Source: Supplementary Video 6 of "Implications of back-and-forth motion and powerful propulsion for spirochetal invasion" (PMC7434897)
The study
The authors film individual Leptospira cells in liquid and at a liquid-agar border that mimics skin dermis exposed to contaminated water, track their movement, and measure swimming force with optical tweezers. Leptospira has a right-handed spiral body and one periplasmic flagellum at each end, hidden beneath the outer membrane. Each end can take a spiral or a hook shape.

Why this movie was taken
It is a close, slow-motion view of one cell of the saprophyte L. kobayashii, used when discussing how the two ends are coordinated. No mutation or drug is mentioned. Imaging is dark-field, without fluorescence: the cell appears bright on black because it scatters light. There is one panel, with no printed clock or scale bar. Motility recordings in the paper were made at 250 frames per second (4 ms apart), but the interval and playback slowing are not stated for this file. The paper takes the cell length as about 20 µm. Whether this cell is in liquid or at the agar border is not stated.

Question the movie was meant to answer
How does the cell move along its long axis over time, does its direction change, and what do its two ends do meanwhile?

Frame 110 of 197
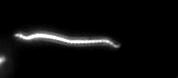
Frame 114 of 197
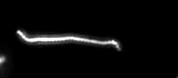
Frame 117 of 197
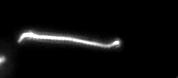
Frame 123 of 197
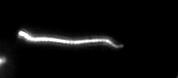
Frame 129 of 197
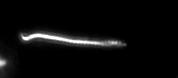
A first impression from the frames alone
The two end motors switch one after the other, and the leading spiral goes first both times. Seen: A slows, holds a hook-like pose (nearly identical at 113 and 114), then sends bends outward, while B becomes a fast beaded spiral only at about 123-124, some ten frames later. Travel stalls between the two. At about 193-197, B, now the leader, shows the same pause, hook and outward bends while A has not yet changed. Established: matched ends tend to give rotation without net travel. Inference: reversal passes through a matched-end state entered by the leader. If frames are 4 ms apart the lag is about 40 ms, which is probably too short for a signal diffusing from one end to the other. That leaves mechanical coupling, a signal reaching both ends from elsewhere, or independent switching. Two episodes, one incomplete, cannot exclude chance order.

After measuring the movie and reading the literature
Reversing Leptospira: front end changed shape first
In the one complete reversal filmed, in one cell, the leading end of this corkscrew bacterium turned from spiral to hook about 7-11 video frames before the trailing end turned from hook to spiral; a second reversal also began at the leading end, but the film stops before it finishes.

What could not be tested comes first: the movie holds one cell, one complete reversal and the start of another, and no other movie opened can time both ends (0 of 5). No rule or cause can be drawn from it.

Leptospira swims with a gyrating spiral in front and a hook behind, so a reversal requires both ends to exchange shapes. I traced the midline in all 197 frames and followed each end. For 110 frames the left end, A, leads: bends run inward in 97% of frames and its tip stays within 2.9 px of the axis. At 112-113 the bends turn outward and the tip swings to about 4 px, a hook. The trailing end, B, remains a hook through 118-119 and becomes an S-shaped spiral at 121-123. The lag is 7-11 frames, with about two frames' uncertainty at each end; at an assumed 4 ms per frame it is about 28-44 ms. At 193-195 B, now leading, turns into a hook while A is still a hook when the film ends. The leader changed first in 2 of 2 episodes.

The claimed stall is weaker. Between 110 and 122 B's tip stands nearly still, but A's tip and the midpoint move rightward, the midpoint at over half its later speed. Matched ends rotating without travel is therefore not cleanly shown. A's hook turns faster while both ends are hooks (about 6 frames against 27), but these are estimates from 4 and 5 axis crossings, B does not speed up, and A's second speed-up starts with or before B's change. This is no proof of mechanical coupling. The direction index also errs at times, as at A near frames 142 and 155.

That shape reports motor direction is established in the field. Diffusion of CheY-P across 20 um would take 20-40 s, which the source paper already argues. Independent switching in chance order would give 2 of 2 leader-first one time in four, so it remains open, as do mechanical coupling, a signal reaching both ends, and slow shape change at B.

The paper uses this video only for reversal within <1 s; its text, Fig. 2 and Fig. S3 give no order or lag. The nearest paper opened, PMC8837006, describes the hook-hook rotation mode and names the reversal timing of the two ends as open. What is left is one measured sequence, useful as a pilot.

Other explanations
1. Independent switching with chance order: not excluded, 2 of 2 leader-first has p = 0.25. The close succession after about 110 steady frames hints at coupling, but in only one complete reversal. About 0.4.
2. Motors switch together and B's shape lags: A changed in about 2 frames and B's bends still ran mostly outward through 121 (+0.08 at 113 and -0.06 at 114 are exceptions), which speaks against it. Hook-to-spiral change may be slower than the reverse; only one such change at B was filmed. About 0.2.
3. Mechanical or load coupling: compatible with the lag; untested. The change of A's gyration with B's state would fit, but B's own gyration did not speed up, and A's second speed-up starts at about 191-192, with or before B's hook at 193-195, so cause and effect cannot be ordered. About 0.3.
4. CheY-P diffusing end to end: 20-40 s expected for 20 um; it would need seconds per frame to fit. A signal reaching both ends locally is not excluded. About 0.1 for a shared signal.
5. Duplicate frames or focus artefact: rejected.

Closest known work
Nearest opened: PMC8837006 (passages read). Same: spiral-hook swims, hook-hook and spiral-spiral rotate without net migration, cells pass between swimming and rotation modes (Fig. 2 legend draws rotation as hook-hook), reversal within <1 s, CheY-P diffusion too slow. It leaves random switching open and calls for higher-resolution timing of the two ends. What is left as new: an order and a frame lag for one complete reversal.
PMC7225975 (passages read): argues for synchronized reversal and a CheY-independent mechanism; no sequence measured.
PMC7332011 (passages read): Campylobacter reverses stepwise, leading filament first; external filaments and wrapping, so a different mechanism.
PMC7696710 (passages read): lags between E. coli motors set by distance from the receptor array.
PMC6158295 (passages read): H. suis bundles swap at reversal; no order between poles in passages read.
Not opened: Takabe et al. 2017 (Microbiology), the primary study of Leptospira mode transitions, which may already contain such sequences.

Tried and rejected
Duplicate frames behind the alike poses at 113-114: rejected. A full stall: not supported; midpoint moves +0.15 px/frame in 110-122, and the best two-knot fit puts knots at 112 and 139, not around the hook-hook window. The three-knot fit gives 110, 121 and 133, with about +0.12 px/frame between 110 and 121. Bend direction at B after 122: too noisy to use (63% inward). Faster gyration of both ends as a mark of the hook-hook state: dropped, since only A shows it. Replication: resolution insufficient.

